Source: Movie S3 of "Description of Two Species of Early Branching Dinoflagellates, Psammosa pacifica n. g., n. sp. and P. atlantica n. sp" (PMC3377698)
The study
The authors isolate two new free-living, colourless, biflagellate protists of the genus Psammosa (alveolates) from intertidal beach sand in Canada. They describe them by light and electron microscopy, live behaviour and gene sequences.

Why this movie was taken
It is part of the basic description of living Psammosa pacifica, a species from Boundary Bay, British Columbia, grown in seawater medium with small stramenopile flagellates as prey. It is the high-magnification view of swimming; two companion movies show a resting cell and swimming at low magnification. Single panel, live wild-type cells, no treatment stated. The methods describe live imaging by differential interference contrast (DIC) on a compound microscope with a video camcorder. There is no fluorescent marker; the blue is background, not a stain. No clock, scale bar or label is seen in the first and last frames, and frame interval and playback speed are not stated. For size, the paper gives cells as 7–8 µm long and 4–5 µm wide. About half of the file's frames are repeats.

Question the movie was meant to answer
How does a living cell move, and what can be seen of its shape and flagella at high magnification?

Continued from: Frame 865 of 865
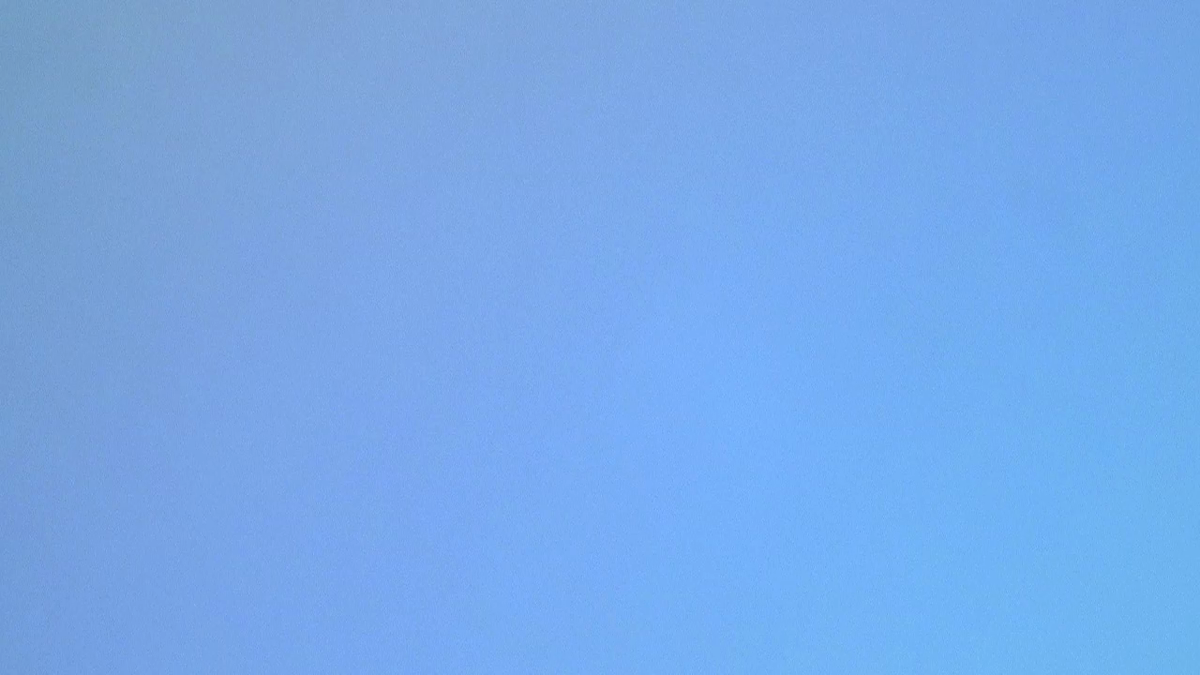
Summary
Psammosa pacifica swims by flagellar beating, which here drives a nearly rigid, probably flattened cell forward with its rounded end leading. The cell rolls as it advances, about once every 30–40 frames and per body length or slightly more. At frames 235–249, 347–361 and 517–531 the subapical notch and a bright rear inclusion change flanks together, as half a roll would produce.

Turning is stepwise. Once per roll the cell swings clockwise, typically by about 45–75 degrees in 6–12 frames, while moving roughly twice as fast (43–49, 111–119, 231–237, 343–351, 411–423, 511–521, 585–597, 761–773). Each swing comes as the notch turns onto the left flank. While the notch is on the right, the heading holds or drifts slightly back. Five or six swings probably make one loop. Loops ranged from about one body length across (541–589) to two (589–697). Some arcs passed out of view, so one continuous cell is inferred. An abrupt jump at 397–399 is probably a break in the recording or a stage movement. Progress was unusually slow around 699–721; the cell left at 799 and was absent at 865. Frame interval and playback speed are unknown, so speeds and beat rates cannot be given.

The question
The movie answers this partly. Movement is shown well: a living cell swims rounded end first, rolls and turns clockwise in steps. This matches the mode the authors label swimming with rotation in their low-magnification movie; the other mode, spiralling without rotation, is not seen here. Its shape is also fairly clear: an elongated, asymmetric body, broad in some orientations and slender in others, with a granular interior and a subapical depression (357–365, 531).

The flagella are answered less well. Strands fan from the notch (19–33, 245–249, 389–403, 431, 495–503), where the two flagella of this species insert, below the apex on the ventral side [PMC3879320]. A fine thread trails behind the rear or swings out beside it (351–355, 541–543, 595–601, 773–779; more faintly at 25, 75–77, 255 and 427). It is probably the posterior flagellum, labelled on a resting cell in the companion movie. Neither flagellum can be traced from base to tip, so lengths, waveforms and separate roles are not shown.

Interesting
First, clockwise turning is locked to one phase of the roll. A free helical swimmer should swing equally both ways in projection, so something breaks the symmetry: drag near glass, or a beat that changes through the roll. I am fairly sure of the pattern, but unsure of its cause. A rolling cell in the low-magnification movie also makes angular, clockwise loops, so the bias may not be peculiar to this cell. Tracking many cells in 3D, near the upper glass, near the lower glass and in deep medium, would test this: surface drag predicts opposite turning at the two surfaces.

Second, rolling and advance seem coupled, at about one turn per body length. A fixed beat geometry could set this pitch. Confidence is moderate, because roll is inferred from few landmarks. High-speed imaging in media of different viscosity could test whether pitch stays constant as speed changes.

Third, at least two bright rounded inclusions keep their place near the rear through many rolls (clearest at 581, 719 and 753–759). The authors label a similar inclusion in a resting cell a refractile body. Their persistence is fairly secure; their content, food remains or reserve, is a guess. Feeding labelled prey, starvation and lipid or polysaccharide stains would distinguish these.

